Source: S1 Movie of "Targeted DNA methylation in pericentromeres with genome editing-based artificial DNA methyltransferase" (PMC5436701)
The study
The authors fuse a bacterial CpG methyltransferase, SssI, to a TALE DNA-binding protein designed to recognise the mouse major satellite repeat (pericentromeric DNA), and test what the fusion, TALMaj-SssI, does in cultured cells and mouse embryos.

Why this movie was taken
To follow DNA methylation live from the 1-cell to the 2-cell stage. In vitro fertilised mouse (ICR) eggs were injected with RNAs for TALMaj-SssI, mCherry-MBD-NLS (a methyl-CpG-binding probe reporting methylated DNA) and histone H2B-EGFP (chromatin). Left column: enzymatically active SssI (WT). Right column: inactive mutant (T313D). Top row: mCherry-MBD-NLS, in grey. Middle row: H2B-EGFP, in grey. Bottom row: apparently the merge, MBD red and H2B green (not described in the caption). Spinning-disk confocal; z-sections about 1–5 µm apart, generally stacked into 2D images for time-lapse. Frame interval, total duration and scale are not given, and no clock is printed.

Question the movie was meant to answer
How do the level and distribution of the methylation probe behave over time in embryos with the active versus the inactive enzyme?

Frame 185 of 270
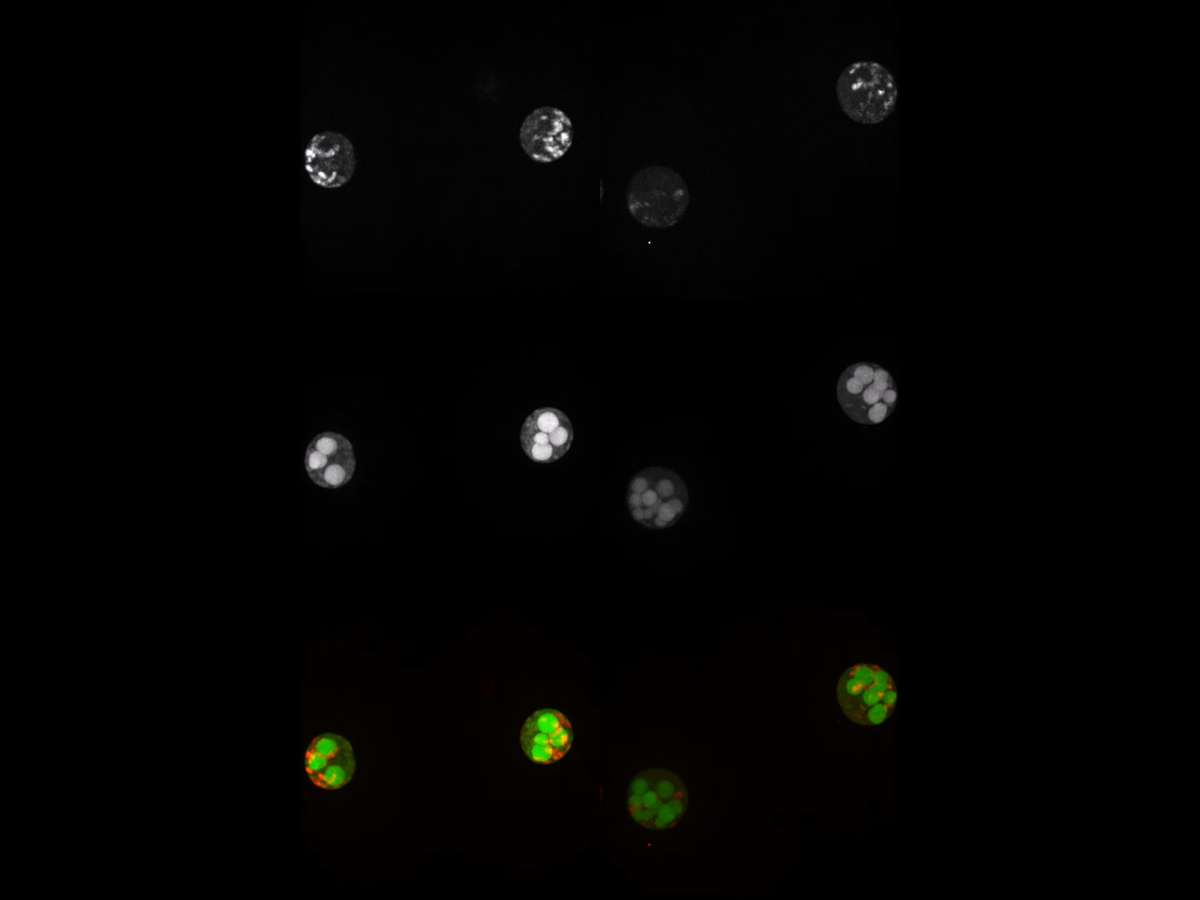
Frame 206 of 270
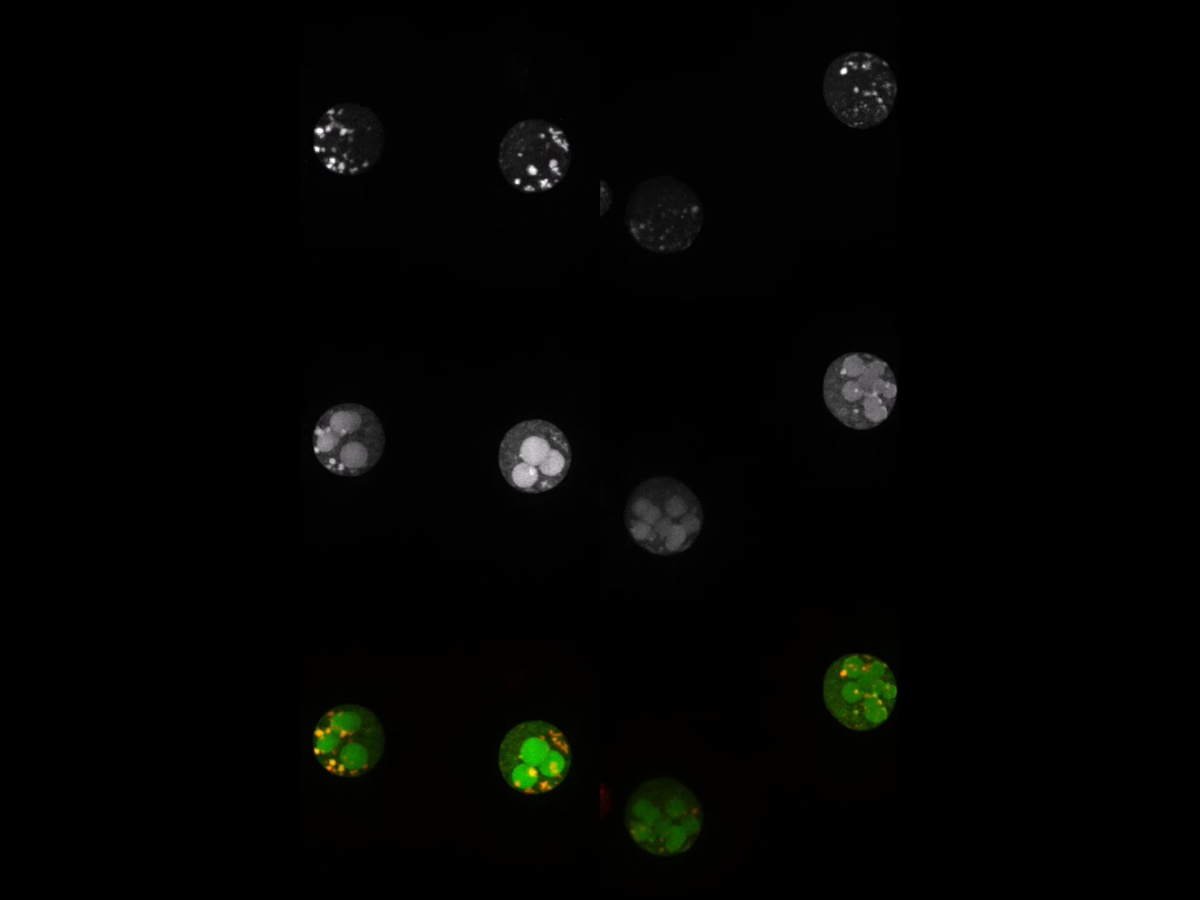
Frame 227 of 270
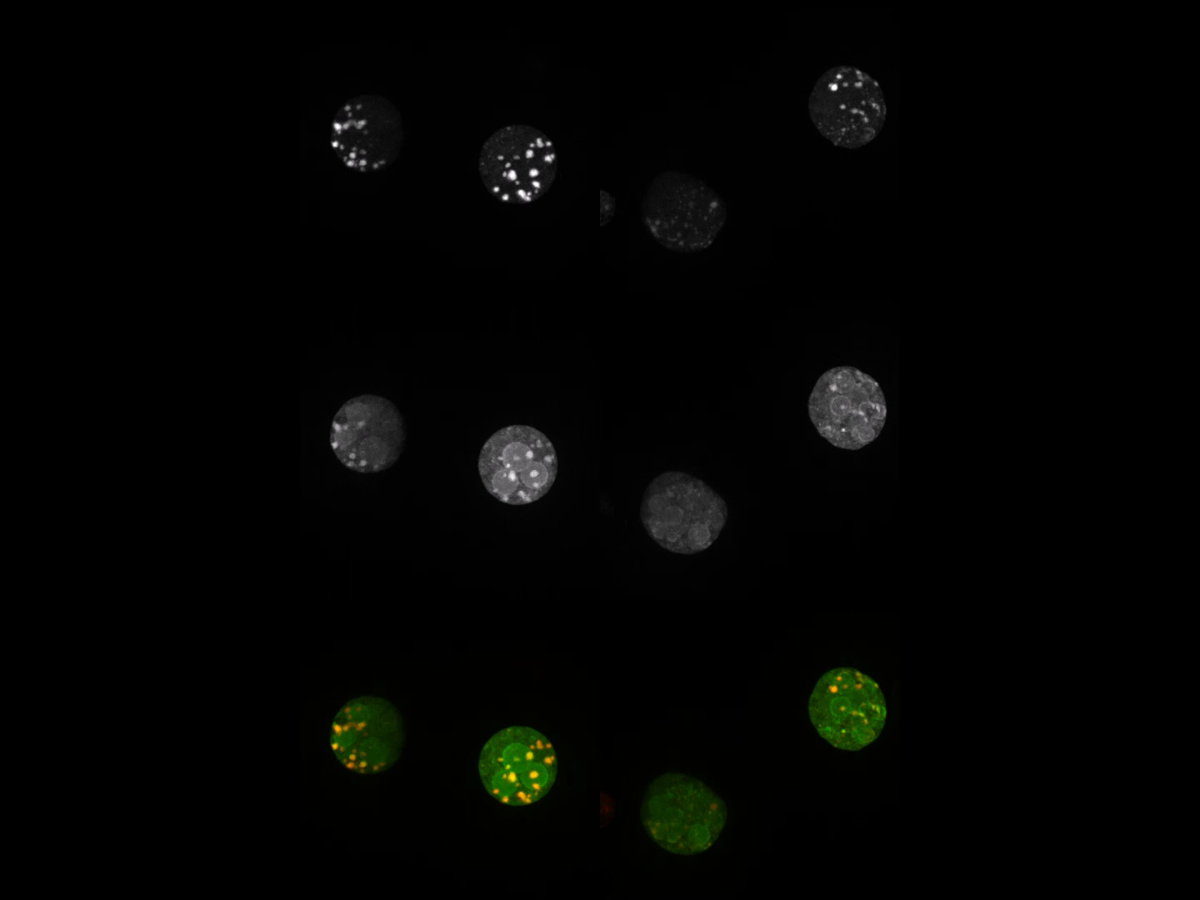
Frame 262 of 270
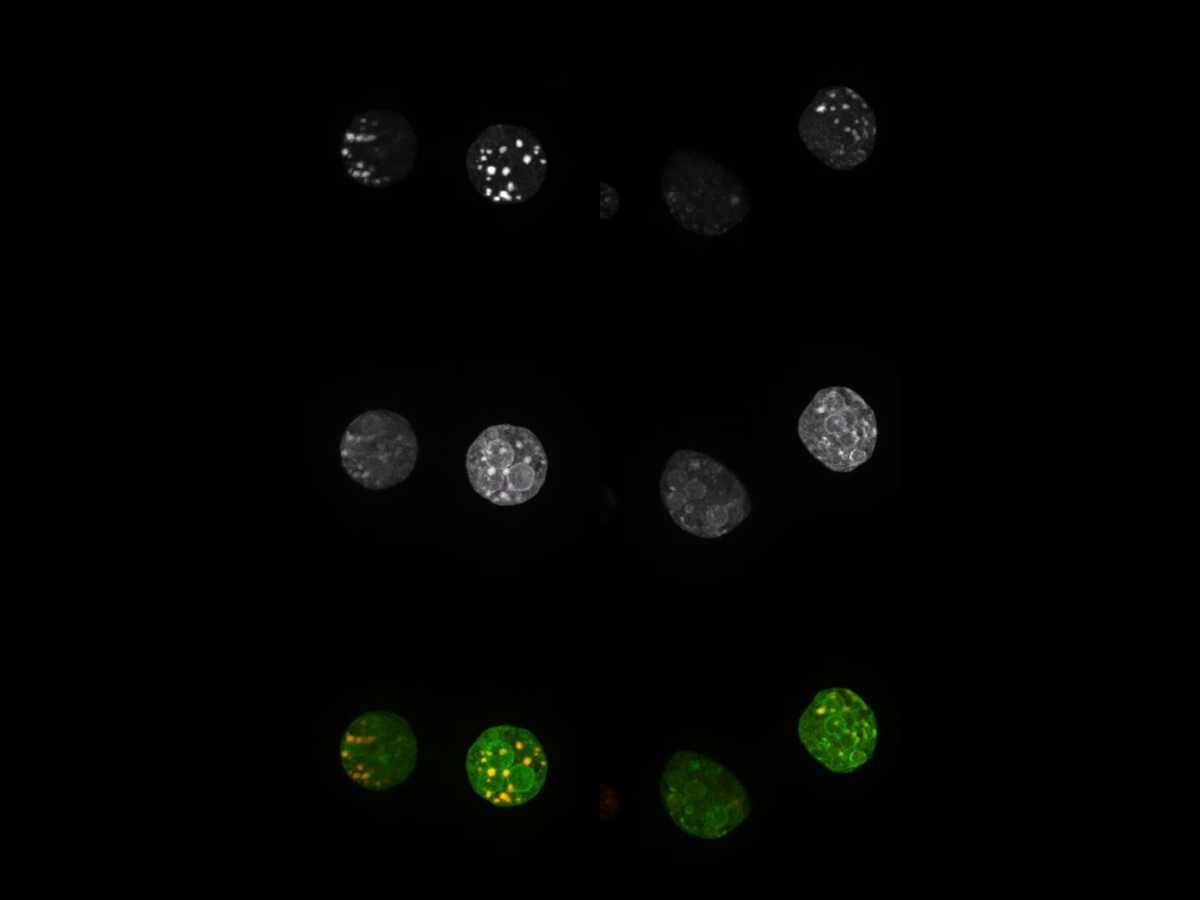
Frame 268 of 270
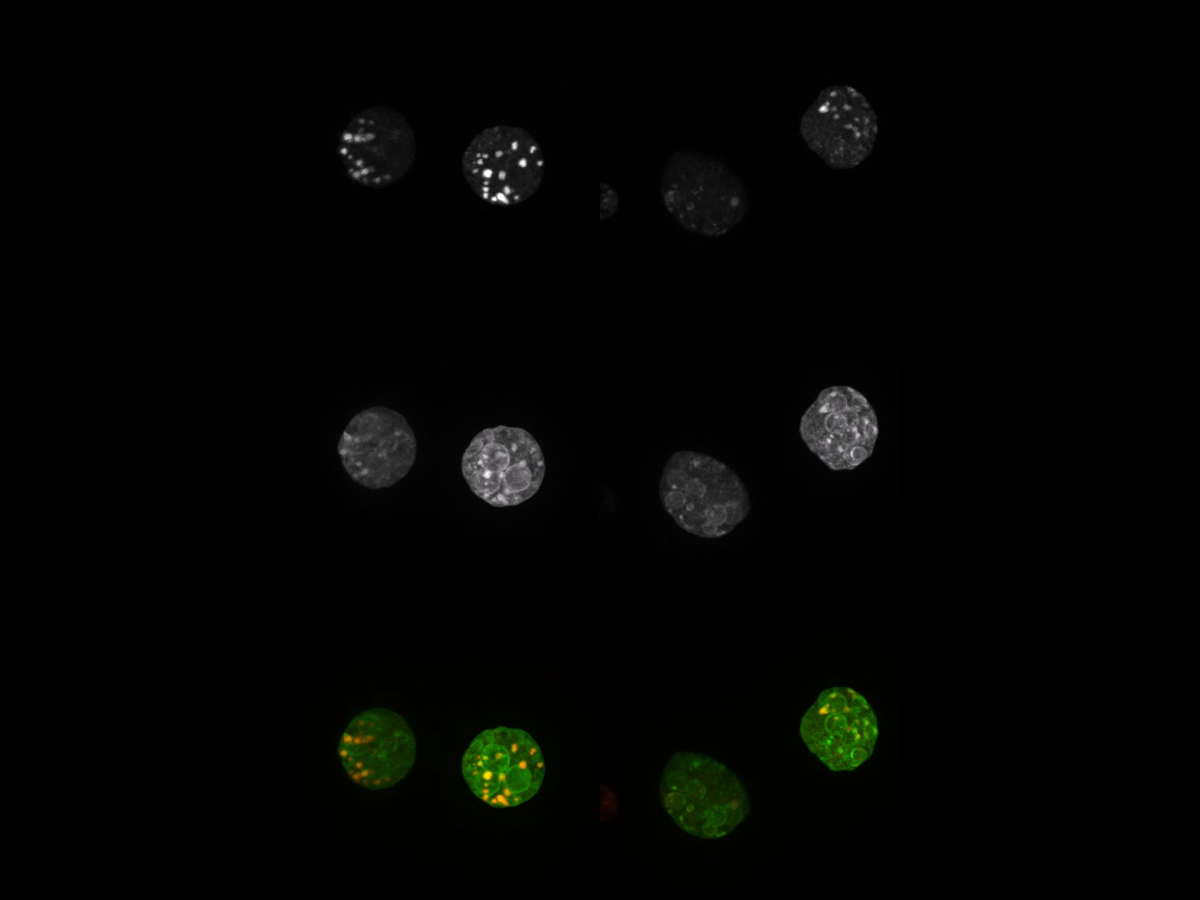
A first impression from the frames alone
Active-enzyme chromatin packs into discrete MBD/H2B-dense spots, while inactive-enzyme chromatin forms a network. Seen: in the active-enzyme nucleus, MBD clumps round up into compact foci, and H2B-EGFP becomes dense at many of the same places against smoother chromatin. The inactive-enzyme nucleus shows a reticulated H2B texture with fewer matched dense spots, although its H2B detail is good. Known: mouse chromocentres form progressively during the two-cell stage. Inference: added CpG methylation at satellite may promote early or stronger heterochromatin packing, rather than only adding a mark. The alternative is that chromatin already differed in developmental timing or depth, or that dense DNA simply holds more probe. Excess MBD probe bound to methylated satellite could itself cross-link or compact it.

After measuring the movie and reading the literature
Rounder chromatin spots in embryos with added methylation
In one mouse embryo with the active methylating enzyme, dense chromatin spots in both daughter nuclei became rounder and more brightly marked than in both nuclei of one embryo with the inactive enzyme, but both embryos formed dense spots and a chromatin network, and one embryo of each kind cannot show the cause.

What is missing comes first: there is one embryo per enzyme, no mock or probe-free embryo, no satellite FISH and no heterochromatin mark, so cause cannot be tested from this movie. The second movie is mitotic only.

After the first division the mouse embryo rebuilds its nucleus around nucleolar precursor bodies (NPBs), and satellite DNA, at first in rims on these bodies, gathers into spherical patches. Does artificial methylation change that?

The probe difference is plain. In 2 of 2 active-enzyme daughters MBD is more focal (CV about 1.0) than in 2 of 2 inactive-enzyme daughters (0.66 and 0.37). The paper reports this as a heterochromatin index and draws the same suggestion. But that index is made from the probe, so it cannot tell more methylation from more packing. The H2B channel could.

H2B does become dense at MBD foci. This is not bleed-through: the polar body is bright red with almost no green, and mitotic chromosomes show no WT-specific H2B excess at MBD-rich sites. Nor is it chance overlap. But it is not peculiar to the active enzyme. The clearer T313D nucleus makes about as many dense spots, of equal peak density, on nearly the same time course, and H2B network texture grows in 4 of 4 nuclei. The contrast of spots against network is overstated, and the paper's still H2B panels show no such split.

What remains is shape. From frame 220 on, MBD-carrying H2B spots are rounder in both active-enzyme nuclei than in both inactive ones, at all seven thresholds and after blurring. Against this: the gap is absent or reversed at frames 199-219, the dim T313D nucleus gives few spots, a threshold-free axis ratio overlaps between the dimmer WT and the clearer T313D nucleus, and MBD-spot shape does not separate them late.

Staging is ambiguous. Anaphase is nearly simultaneous, yet H2B drains from NPBs earlier in T313D. Matched on that event, WT spots are denser; matched on time, the clear nuclei are similar. Draining also depends on H2B-EGFP amount, higher in the WT embryo. The T313D nucleus has about six NPBs, WT three, which itself favours rims.

So rounder spots are seen in one embryo; methylation as the cause, and any stronger compaction, are untested. Most of the finding is in the source paper. The unmeasured H2B shape lead is modest.

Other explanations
1. Added methylation makes satellite round up or condense earlier (about 20%). For: late roundness in both WT nuclei, absent at frames 199-219 and then emerging; H2B peak tracks MBD more tightly in WT (r 0.71, 0.71 against 0.48, 0.30); matched on draining of H2B from NPBs (ratio 2.0), H2B contrast at MBD peaks is 1.74, 1.68 against 1.24, 1.17. Against: that clock is confounded by H2B-EGFP level (WT1 126, T1 88 at frame 199); anaphase is nearly together, near frames 168-170 (supplied stills), and by time the density difference in clear nuclei is small; axis ratio does not separate reliably; n = 1 embryo each.
2. The MBD probe on methylated satellite condenses it (about 5%). For: MeCP2 and MBD2 cluster pericentric heterochromatin. Against: MBD1 shows weak interaction with MBD2 and none with MeCP2 in the same paper (PMC3546041), and this probe is an MBD1 domain. Untested without probe-free embryos.
3. Depth or focus in 2D projection as main cause (about 15%). For: T2 and WT2 are dim and blurred; sections 1-5 um apart; T2 spot counts are small. Against: WT1 and T1 both show sharp rims, and extra blur does not remove the gap.
4. mCherry bleeding into green: excluded.

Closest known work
Nearest: PMC5436701 (source, opened): same embryos, same suggestion, measured on MBD only. Left as new: later-emerging rounder H2B spots, in one embryo.
PMC3517311 (opened at passages; 3D-FISH): satellite rims round NPBs become spherical patches in normal two-cell embryos. Same shape change, no methylation change.
PMC4050349 (opened at passages; source of the index): MBD foci visible from the two-cell stage; H2B can give the index but its pattern is less clear. No targeted methylation.
PMC7014263 (opened at passages; authors' 2020 review): restates the WT two-cell result; no H2B measure in the passages seen.
PMC3546041 (opened at passages): MeCP2/MBD2 cluster heterochromatin, MBD1 interacts weakly.
PMC8263065 (opened at passages): in ES cells hypomethylation goes with more chromocentre clustering, so direction is not predictable.
PMC11839162 (abstract only): chromocentres are established after the two-cell stage, factors unclear.

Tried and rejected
Bleed-through (polar body and mitosis). Saturation (minor). Chance overlap (rotation null). H2B spot number and peak density as a WT/T313D difference (none in the clear nuclei). Network texture as T313D-specific (rises in all four). T313D simply younger (NPB draining says ahead, but confounded by H2B-EGFP level). Roundness as a single-threshold or blur effect (rejected for frames 220-270; fails for frames 199-219). MBD-spot shape and threshold-free axis ratio as separators (overlap). A check returned no output and was rewritten as a check.

